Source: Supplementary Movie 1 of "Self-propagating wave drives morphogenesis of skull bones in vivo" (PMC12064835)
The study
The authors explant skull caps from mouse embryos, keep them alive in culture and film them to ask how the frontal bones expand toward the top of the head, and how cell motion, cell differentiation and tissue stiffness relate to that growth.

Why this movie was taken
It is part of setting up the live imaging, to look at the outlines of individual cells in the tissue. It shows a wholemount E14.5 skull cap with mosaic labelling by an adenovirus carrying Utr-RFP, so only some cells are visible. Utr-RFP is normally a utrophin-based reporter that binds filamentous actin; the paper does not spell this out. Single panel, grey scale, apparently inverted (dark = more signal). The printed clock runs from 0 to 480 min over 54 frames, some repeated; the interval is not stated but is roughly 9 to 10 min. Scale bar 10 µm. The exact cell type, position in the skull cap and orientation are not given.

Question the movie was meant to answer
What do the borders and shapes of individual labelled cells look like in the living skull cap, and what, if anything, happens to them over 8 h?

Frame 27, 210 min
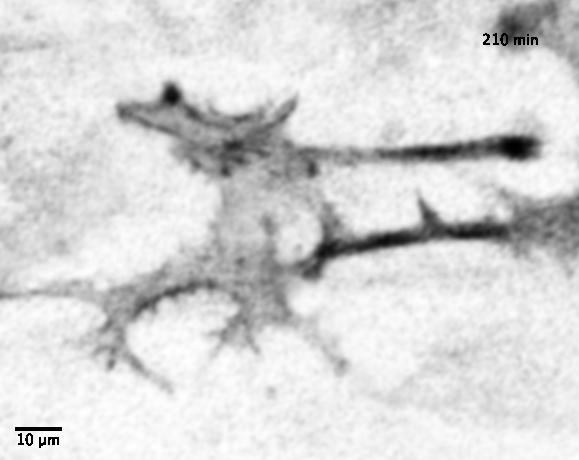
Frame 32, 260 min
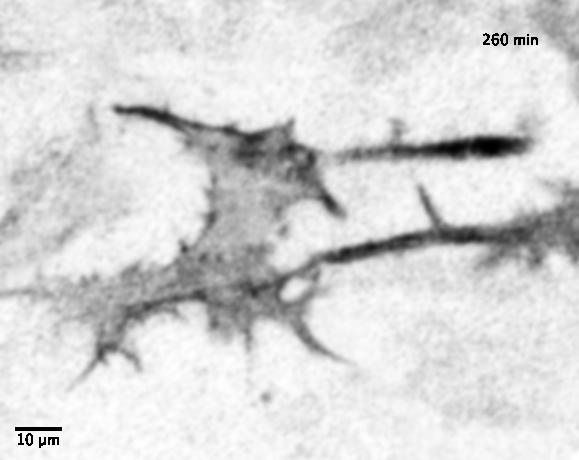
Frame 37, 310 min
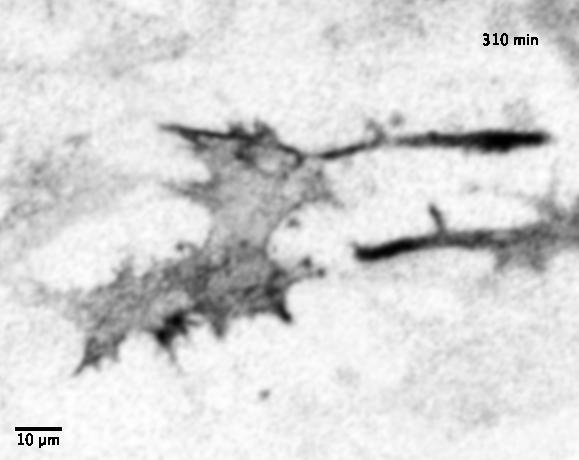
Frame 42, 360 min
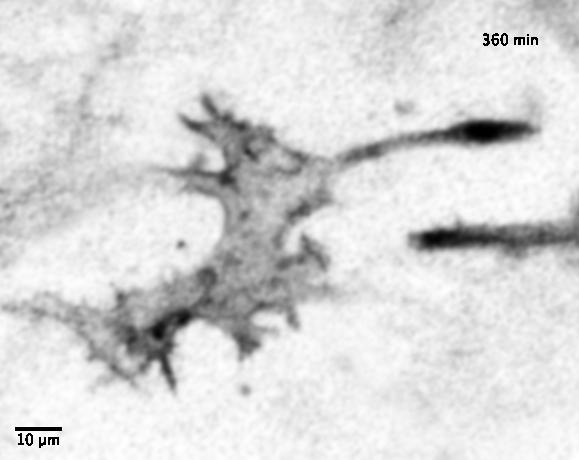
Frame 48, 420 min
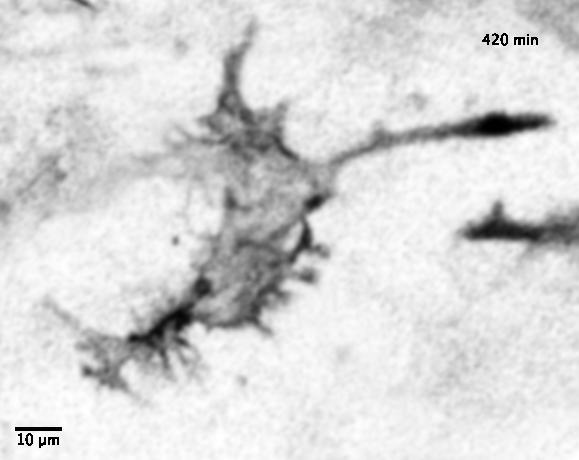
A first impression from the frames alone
A protrusion reaches a labelled dot that was already there, then leaves it behind. Frames: a small isolated dot is visible from about 170 min, roughly 10 µm beyond the nearest foot, and can be followed as it drifts slowly. At 370-390 min a slender central foot from the lower lobe ends on this dot. By 410 min the foot has withdrawn and the dot remains at almost the same place. The notes describe the foot's withdrawal but not the dot or its earlier presence. Established: filopodia can attach to discrete matrix sites or cell-derived deposits. Inference: the dot could be an old adhesion remnant, shed material or an unlabelled neighbour's contact site that the cell finds and briefly grips. A chance overlap in projection is the main alternative.

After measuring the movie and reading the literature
A cell's finger briefly touches a waiting speck
In a living embryonic mouse skull cap, a thin finger of one labelled cell lines up with a 2-micrometre fluorescent speck that was already there, stays joined to it in the image for three frames (about 20-30 minutes), then draws back and leaves it behind; this happened once, and touch cannot be separated from overlap in depth.

What cannot be tested comes first: there is no depth information, no matrix or membrane marker, and the clear event happened once, on 1 of 4 free dots followed in 1 cell of 1 movie. The Methods describe maximum projections for live-image analysis, so overlap in depth is a real concern.

A labelled mesenchymal cell in an E14.5 skull cap keeps throwing out and withdrawing thin feet. About 10 µm below its lower lobe lies a fluorescent speck, about 2 µm across as imaged. The first reader is right that it was there before the foot. It is older than stated: a faint trace follows the same path over frames 9-22, well above shifted paths, and it brightens about twofold at frame 23 without a whole-image focus change.

At 370-390 min a central foot reaches the speck. In those three frames, and in neither neighbour, the signal between foot and speck never drops to background. By 400 min the gap is 4.5 µm, by 410 min 7.4 µm, and the speck stays visible to the end. The sequence is confirmed in projection.

Does it mean gripping? The speck moves 3.0 µm towards the cell between 340 and 400 min, but over half of that precedes visible contact, and another dot moves 1.3 µm the same way. There is no recoil. Its later brightness overlaps earlier values, so nothing shows that the foot took material.

Could it be chance? Shifting the track along the lower edge gives a one-frame tip encounter in over half of placements. A three-frame stop is rarer: 3-6% of overlapping placements, 0 of 5-7 non-overlapping ones at each offset. That favours a real touch, but the rule followed the event and placements are few. Of the other three dots, one has a faint thread for one frame, one a single-frame near approach, and one only drifts off a strand. I favour incidental probing, with or without light touch, and give adhesive contact about 30%.

The speck's origin was not seen. The same cell leaves similar beads where a strand breaks and beside withdrawing spikes, so a shed remnant is likeliest; a neighbour's tip or debris remain possible.

None of the four main figures or Fig. S3 shows this; the text uses the movie only to say borders are too complex to parse. Filopodia holding and releasing 2 µm beads are known in culture (PMC6689027). What is left is one unproven instance in tissue, of low interest until z-stacks and many dots are scored.

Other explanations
1. Transient adhesive contact (about 30%). For: three-frame hold; 0 of 5-7 non-overlapping placements match; about 1.7 µm of cell-ward motion remains after subtracting the other dot. Against: most approach came before visible contact; no recoil on release and slow cell-ward creep to frame 54; depth untested.
2. Identity of the dot, a separate question. Shed remnant of this or another labelled cell (about 55%): beads are left as the lower right strand separates in frames 33-38, and a dot is freed beside withdrawing spikes by frame 40. Against: the target dot's birth was not seen, it is faint from early on, and it brightens with no labelled process joined to it. Dim neighbour's tip or material entering focus (about 30%): fits the brightening at frame 23. Debris or autofluorescence (about 15%): not excluded.
3. Uptake or biting: not supported; the dot remains and the dimming is not specific.
4. Noise or compression: excluded for the dot by its 32-frame persistence.

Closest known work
Nearest: PMC6689027 (opened in part): filopodia attached to 2 µm fibronectin beads pull them, detach or draw tethers. Same: tip-particle attachment and detachment, similar size. Differs: beads placed by laser trap, HeLa cells in culture.
PMC6750930 (opened in part): macrophage filopodia and lamellipodia leave about 30 nm membrane fragments. Same: material left where protrusions withdraw. Differs: culture, far smaller, deposition not re-contact.
PMC11473597 (opened in part): migrasomes persist, adhere or are engulfed, including in embryos. Same: possible identity. Differs: no marker or retraction-fibre origin here; no foot gripping and releasing one in the passages read.
PMC11081009 (opened in part): filopodium-tip vesicles and migrasomes are hard to tell apart.
Searches on calvarial or mesenchymal protrusions and remnants gave no direct match by title and opening. Left as new: only a single apparent instance in embryonic skull tissue.

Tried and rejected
Pull on the dot: unproven, 1.7 of 3.0 µm came before visible contact and a second dot moved too. Loss of material to the foot: dimming not specific. Drift by phase correlation: regions disagreed (near 0 to tens of pixels in x), not used. First null, any distance including engulfment: contact in 84-97% of shifted tracks, too loose; replaced by the tip-ending null. Automatic dot count: dominated by background spots and other cells, so only four dots were followed by hand-chosen starts; 3 of 4 had no sustained encounter. A possible second contact (left-bay dot, frame 51) is one frame of faint thread and is not counted. Deposition by the foot of frames 8-9: not supported, a faint trace may precede it and lies to its right.

